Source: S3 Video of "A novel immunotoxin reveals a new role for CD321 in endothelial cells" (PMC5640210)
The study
The authors screen rat monoclonal antibodies raised against mouse endothelial cells, looking for ones that can carry a toxin into cells. Antibodies are pre-mixed with DT3C, a recombinant diphtheria toxin that lacks its own receptor-binding domain and binds antibody through a protein G domain. By design, it should be toxic only if the antibody-toxin complex is taken up. One selected antibody is called 90G4.

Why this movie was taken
It is the control of a pair. SVEC4-10 mouse endothelial cells were seeded in a 96-well plate and, one day later, given DT3C with an isotype control antibody (rat IgG2a, kappa; 100 ng per well); the companion movie uses 90G4. Single-panel phase contrast from an IncuCyte system, with no fluorescent marker; 21% oxygen, 5% CO2. One image every 3 h; the printed clock runs from day 0, 0:00 to day 3, 0:00. Scale bar 300 µm; field 1.58 x 1.19 mm.

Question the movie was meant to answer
How do cell coverage, shape, movement and survival change, if at all, over three days with the control complex, both in isolated cells and in cell groups?

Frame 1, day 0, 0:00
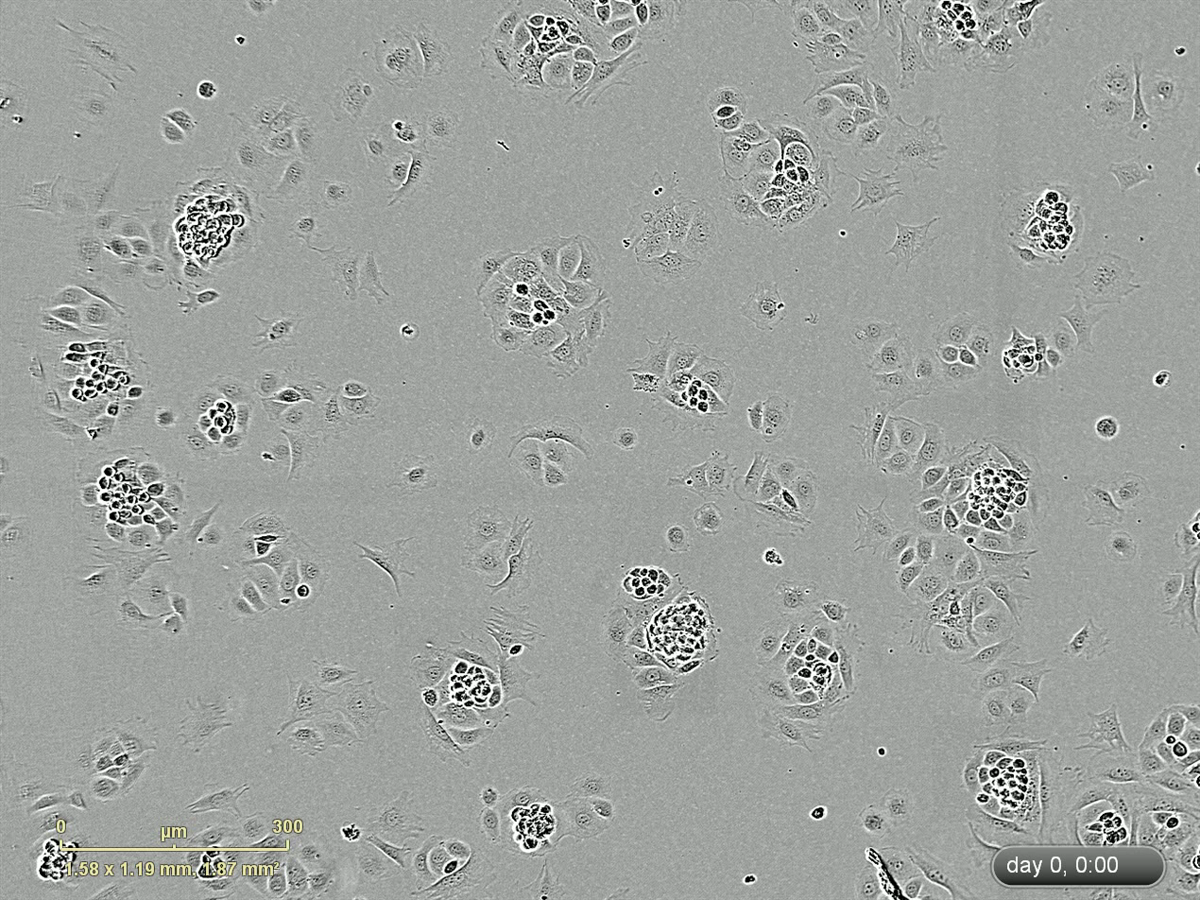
These are SVEC4-10 cells, an SV40-immortalised mouse endothelial line that normally sticks to the dish, spreads, crawls and divides until neighbours meet in a cobblestone-like sheet. The experiment asks whether DT3C harms them without an antibody that carries it inside. From other work, diphtheria toxin's catalytic domain must reach the cytosol from acidified endosomes, where it inactivates elongation factor 2 and stops protein synthesis. The isotype antibody should give the complex no endothelial antigen to grip, so little toxin should enter, although slow fluid-phase uptake remains possible.

One day after seeding, the culture is attached but sparse, with most of the substrate bare. Single cells have flattened, with visible nuclei and spiky or fan-shaped edges that suggest active adhesion and protrusion. Others form islands in which spread cells fit against one another around compact heaps of rounded, phase-contrasting cells. These heaps are probably aggregates that were not fully dissociated at seeding and from which cells are spreading outward, though local crowding or some dying cells could contribute. A few small, dense bodies lie apart, and one still image cannot separate dead cells from mitotic or loosely attached ones. This is therefore the baseline, and no toxin response can yet be read from it.

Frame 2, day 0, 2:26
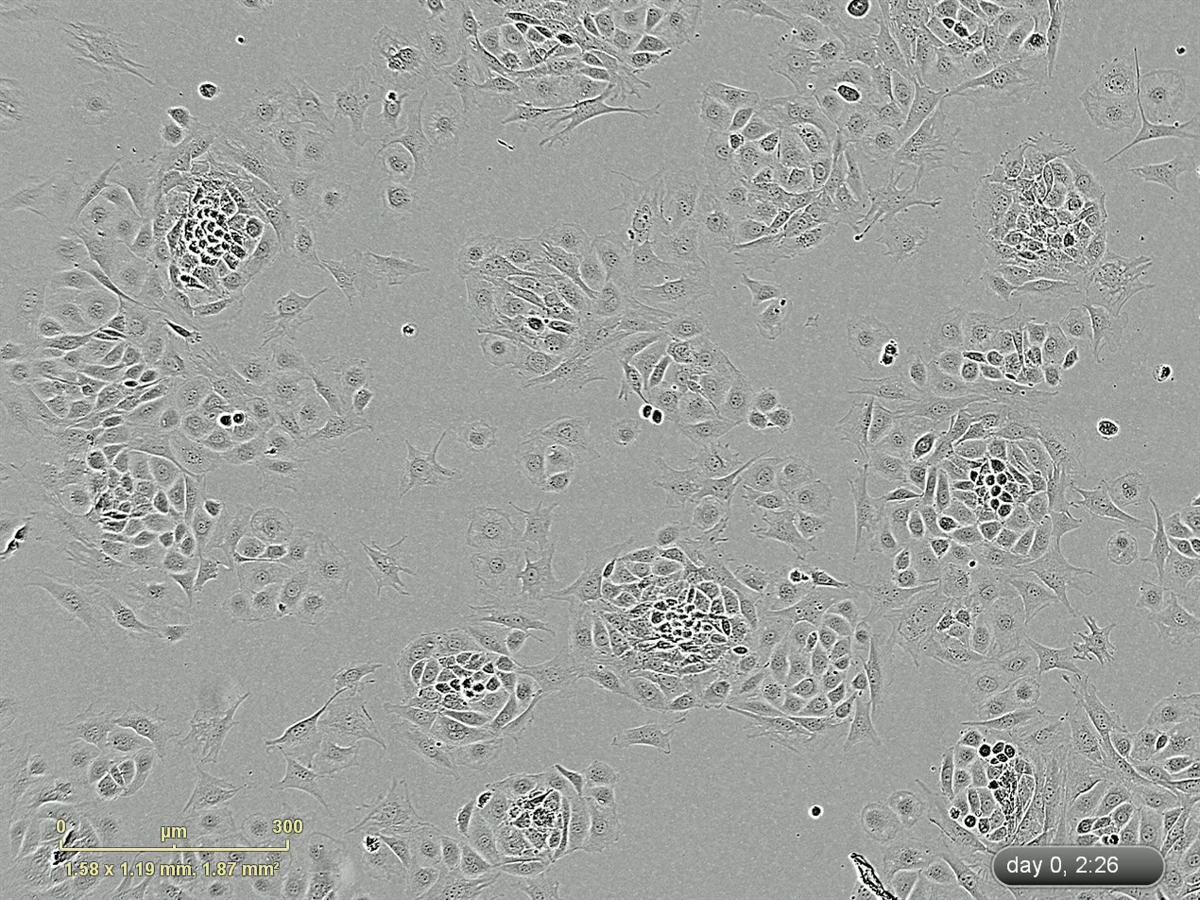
The heaped cells are coming down onto the dish and spreading, so the islands widen mainly by unpacking rather than by proliferation, since a couple of hours is too short for most cells to divide. The compact cores shrink while polygonal cells with clear nuclei multiply around them. One heap right of centre has become almost entirely a flat cobblestone patch, and its margin now meets the larger neighbouring island. This supports the aggregate explanation and makes widespread death in the heaps unlikely.

Outward spreading probably combines integrin adhesion and actin-driven protrusion at the free edge with retained cell–cell contacts, because the cells mostly advance as a coherent group. Some rim cells are stretched along the border, while others extend spikes onto bare substrate. Isolated cells change shape but stay spread. A few paired, dense round cells could be recent divisions, though death is not excluded. There is no general rounding or detachment, but this is too early to rule out slow toxin action.

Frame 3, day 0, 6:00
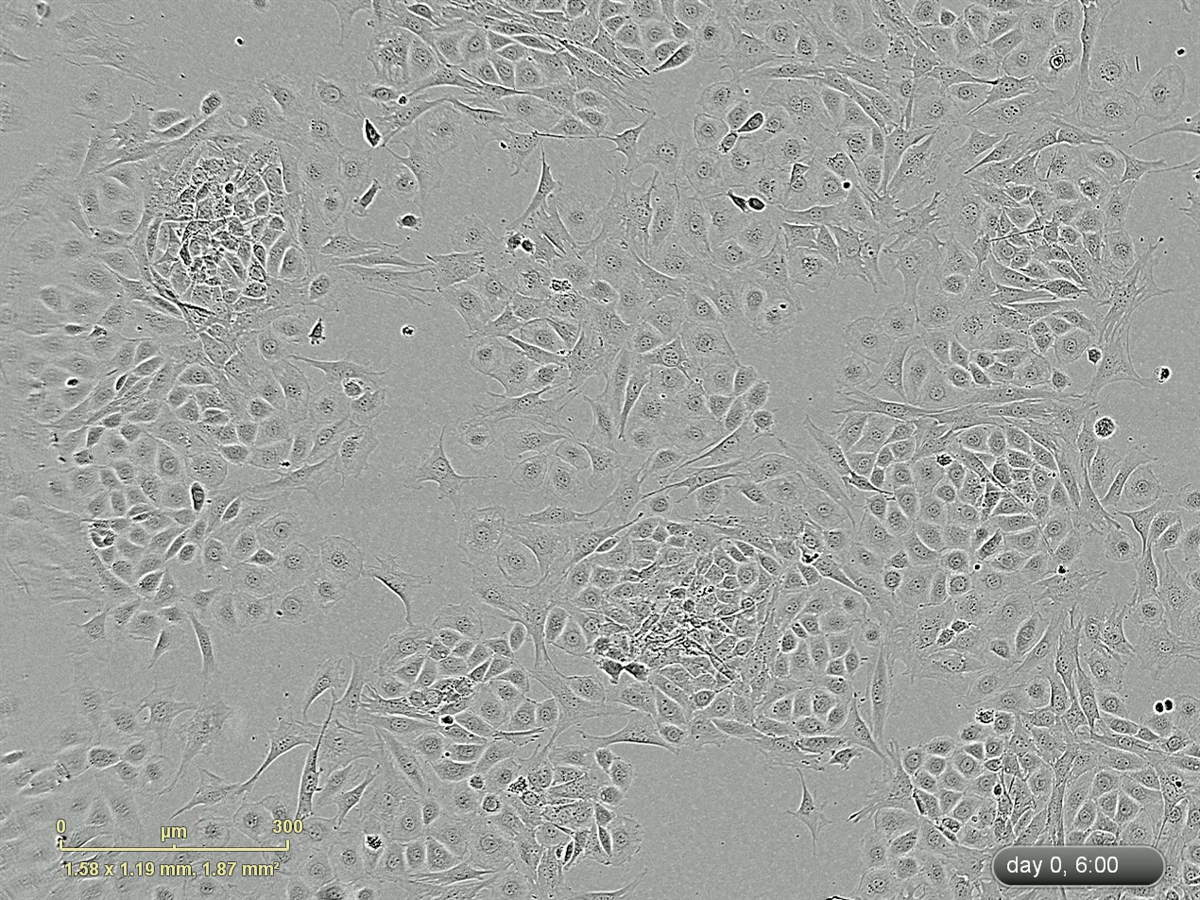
The islands are now joining into a continuous sheet as the last heaped cells settle onto the dish. The dense rounded cores in the right-hand islands have largely become cobblestone cells with clear nuclei, and cells now occupy much of the gap between those islands and the central one. The central and upper-left cores are flattening more slowly; their tangled texture suggests cells still overlapping or crawling over one another, perhaps with some debris.

Elongated cells line the junctions between islands, probably pulled out by migration and by tension through neighbour contacts, while cells inside the patches stay compact and polygonal. Bare areas persist where few cells border them. Division may be adding cells, but spreading and migration can explain most of this gain in about 3.5 hours.

Isolated cells remain attached and protrusive, and dense round bodies are still few. The cells therefore retain working adhesion and motility, though inhibited protein synthesis could take longer to show as death.

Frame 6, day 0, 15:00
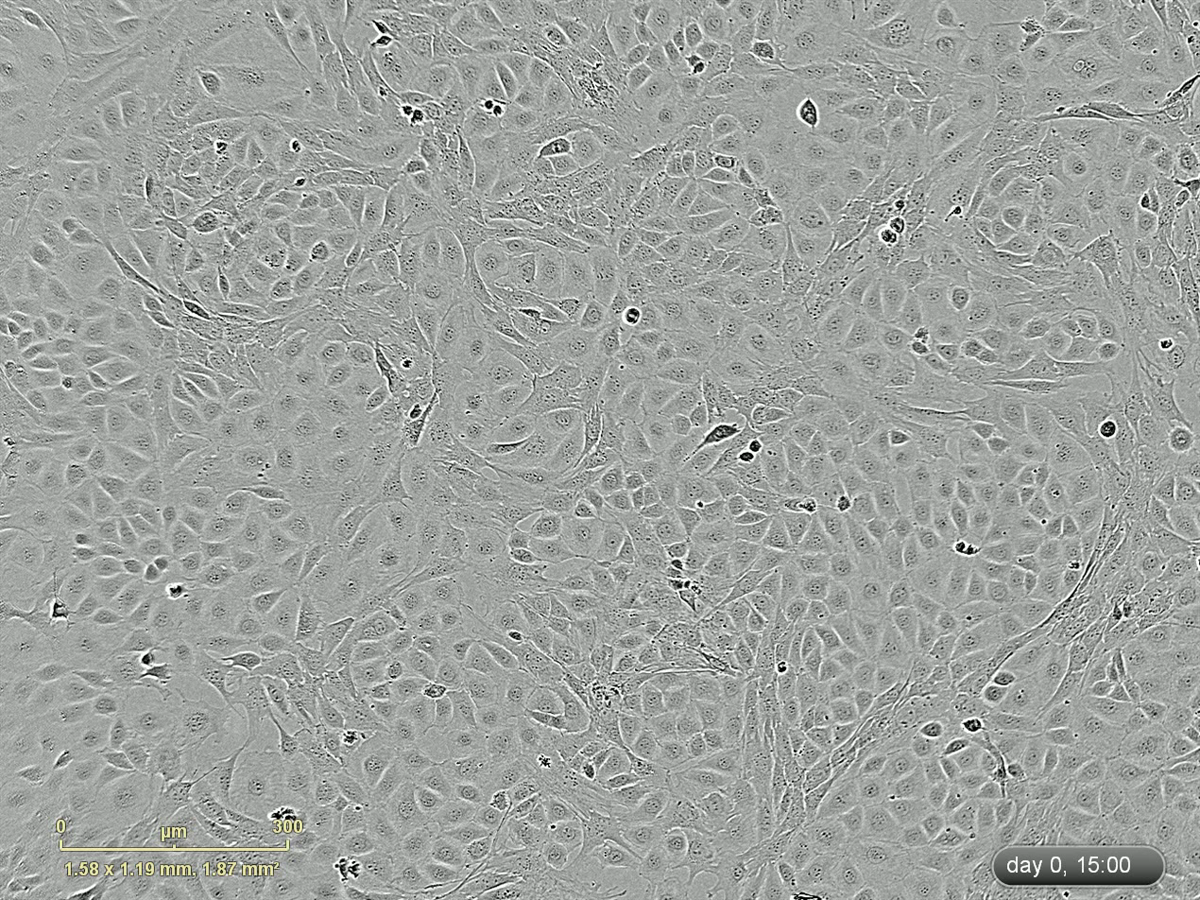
The endothelial cells have closed almost all the bare substrate and now form a nearly continuous sheet. The large central and lower gaps narrow by 9 h, are mostly covered by 12 h and are gone by 15 h, leaving only small openings toward the lower left. The two slow heaps have largely relaxed into flat cells with clear nuclei, which supports the aggregate explanation.

Migration and spreading still drive much of the closure, but division probably now contributes: the sheet gains area while most cells stay compact, and smooth round cells and close pairs appear briefly, as expected of mitosis. Where islands met, cells remain stretched into aligned bundles, probably by crowding and tension between converging fronts.

A few fragmented, knobbly bodies suggest scattered apoptosis, but they are isolated and their places do not become holes. The cells clearly keep the adhesion, motility and energy that closure needs. This does not yet show that the toxin has stayed out, because the companion culture given the 90G4 complex also closes over its first 15 h; a block of protein synthesis would need longer to show as death.

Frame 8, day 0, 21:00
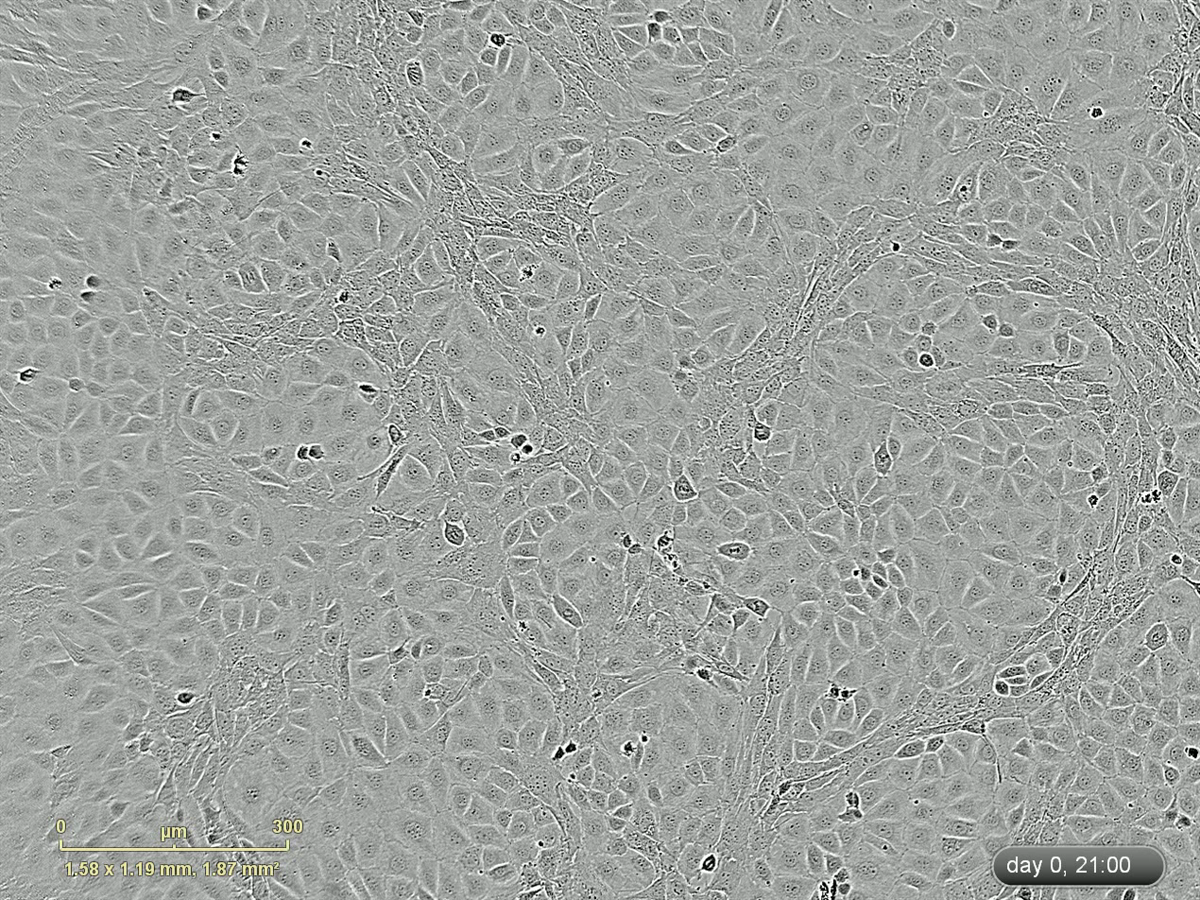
The endothelial sheet has sealed and is now packing more cells into the same area, so the main change shifts from covering substrate to crowding. The last openings toward the lower left are covered by 18 h and stay closed. Division is now better supported: smooth rounded cells, one with a dark bar across its middle like a metaphase plate, appear within the sheet, as do small adjacent pairs.

The bundles between former islands do not relax. They broaden and link into curving, granular bands around cobblestone patches, probably because cells squeezed between expanding patches align and partly overlap. SV40 large T antigen, which disables p53 and Rb, may let these cells keep dividing after contact.

Knobbly, fragmented bodies still suggest scattered apoptosis, but neighbours keep the sheet closed. Nearly a day with the control complex has produced no general rounding or loss. The 90G4 companion culture is likewise growing and almost sealed at 21 h, so survival to this point cannot tell the two treatments apart.

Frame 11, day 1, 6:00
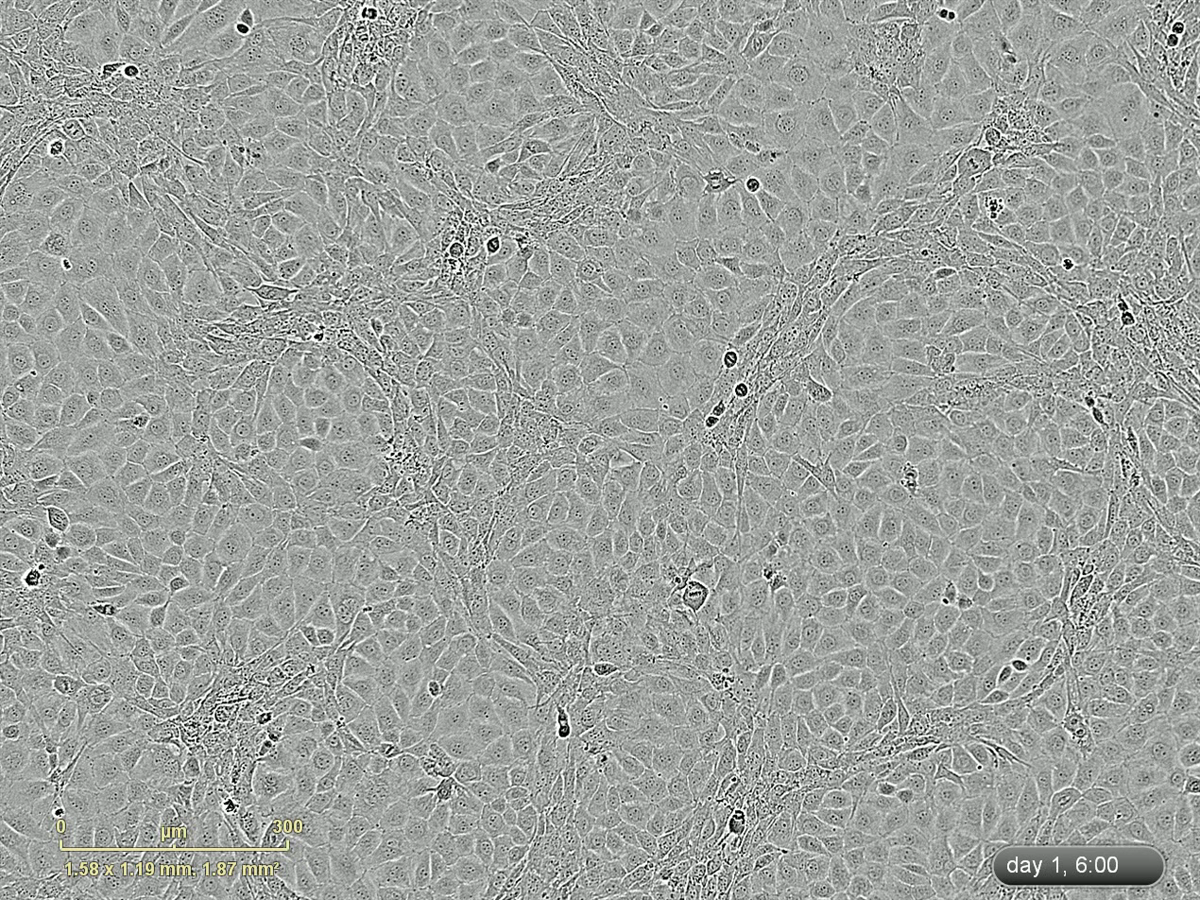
The endothelial sheet becomes more tightly packed, so growth now shows mainly as crowding. Cobblestone cells in the right-hand and central patches look smaller and more numerous, with clear nuclei. Smooth rounded cells appear at different sites from frame to frame, some with a plate-like bar, consistent with continuing division. Dark, knobbly bodies are at their scarcest around day 1, 2:26, so little death accompanies this growth.

Division also breaks the sheet for a moment. At day 1, 0:00 two gaps a few tens of micrometres wide open in the lower middle, each beside a rounded cell with bar-like contents, one still tethered by thin fibres. These cells are probably rounding up for mitosis and pulling away from the dish and their neighbours. Both gaps are closed by 2:26, presumably as the cells or their daughters respread and neighbours move in.

The bands between patches keep their general layout but grow denser and more granular, especially above centre and toward the lower left. Cells are probably overlapping there, with debris or vesicles adding texture. About 30 h of control complex has not stopped growth or repair, although the 90G4 companion sheet is also intact at this age, so toxin entry is not yet excluded.

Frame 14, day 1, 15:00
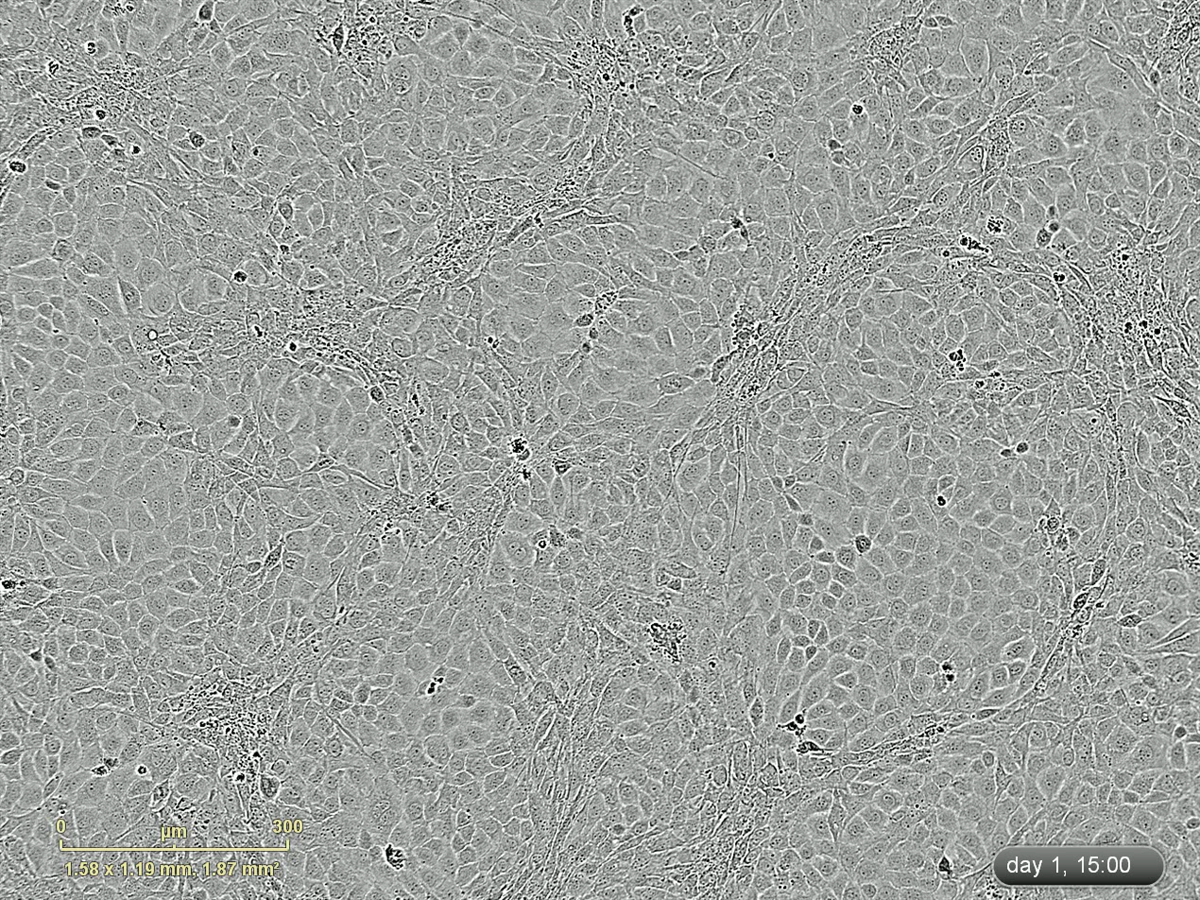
The sealed endothelial sheet is still adding cells and rearranging itself, so crowding now goes along with collective movement. Cobblestone cells pack more tightly, most clearly in the right-hand patch, where a cluster of very small, bright-edged cells appears by 15:00. Division probably supplies them: a rounded cell with a plate-like bar appears at 9:00, and one with two separated dark masses, resembling anaphase, at 12:00.

The bands are not fixed seams. The one above centre is drawn into a straighter oblique bundle, and aligned, elongated cells spread into the lower-middle area, much of it cobblestone at 6:00. Crowded cells are probably sliding along one another and aligning with their neighbours.

Scattered cells still seem to die. Fragmented clusters, including one in the lower centre at 15:00, resemble apoptotic bodies; a similar cluster seen at 9:00 has dispersed by 12:00, and no lasting hole follows. Ordinary turnover under crowding could explain this, though minor toxin uptake is not excluded. At 39 h a closed sheet is still weak evidence about the toxin: the 90G4 companion sheet is also closed, with about as many dark bodies, although its cells have stopped tightening into a fine cobblestone.

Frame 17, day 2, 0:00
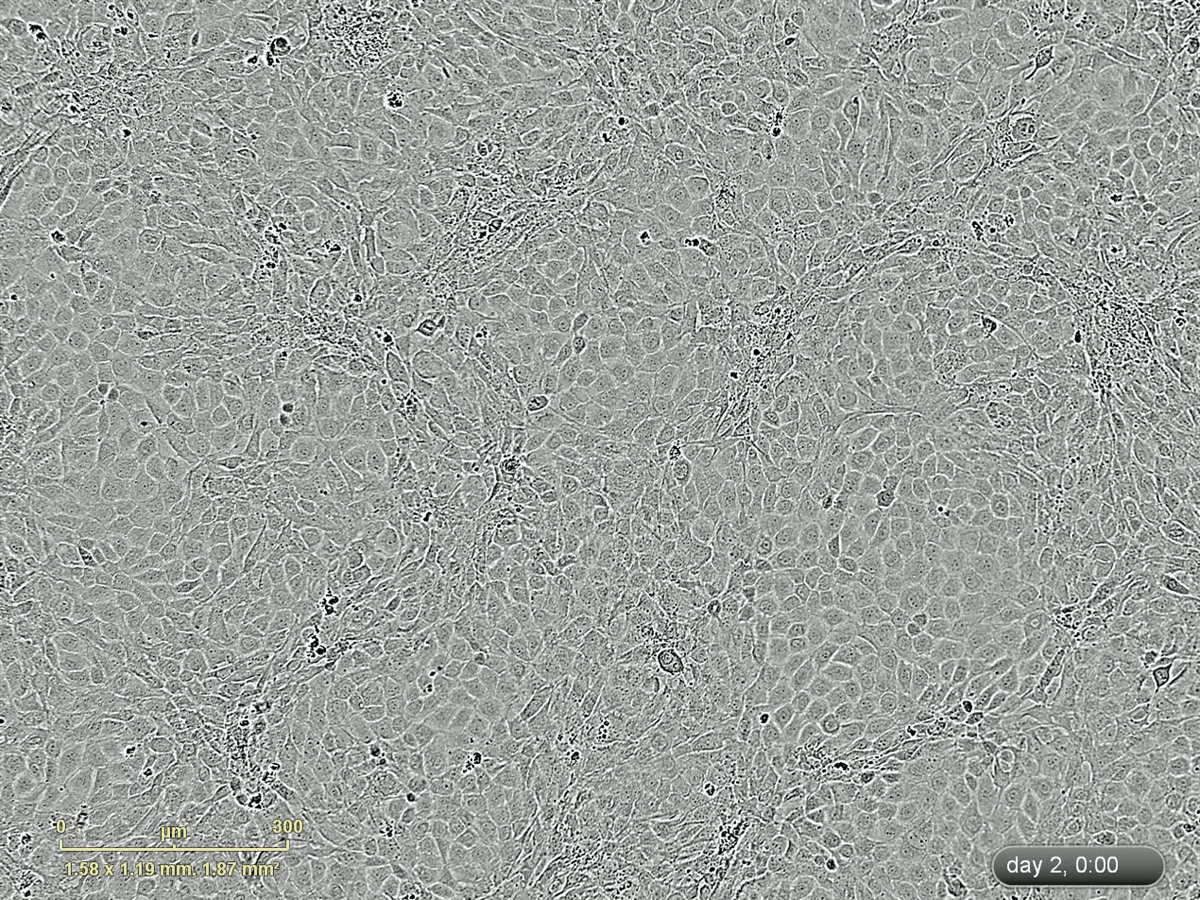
The endothelial sheet stays sealed and slowly remodels, with cell gain and loss apparently close to balanced. The right-hand patch remains mostly cobblestone with clear nuclei. Its cluster of very small, bright-edged cells blends into its surroundings, probably as recent daughters flatten. A close rounded pair there at day 2, 0:00 suggests division continues.

The bands are reorganising rather than simply tightening. The sharp bundle right of centre becomes shorter and more diffuse, the one above centre widens, and the long arc beside the right-hand patch breaks into segments. Cells probably slide out of alignment or spread among their neighbours.

Cell death remains local. Left of lower centre, fragments open into a rosette at 18:00, then dwindle while cobblestone cells hold the site; loose pieces drifting off and engulfment could both contribute. A large, dark-rimmed round cell appears near another former fragment cluster, but its fate is unclear. This is the interval that first separates the treatments: between 39 and 48 h compact dark bodies rise only from about 90 to 105 here, but from about 105 to over 450 in the 90G4 companion culture. The control complex therefore does not cause the death wave seen with 90G4.

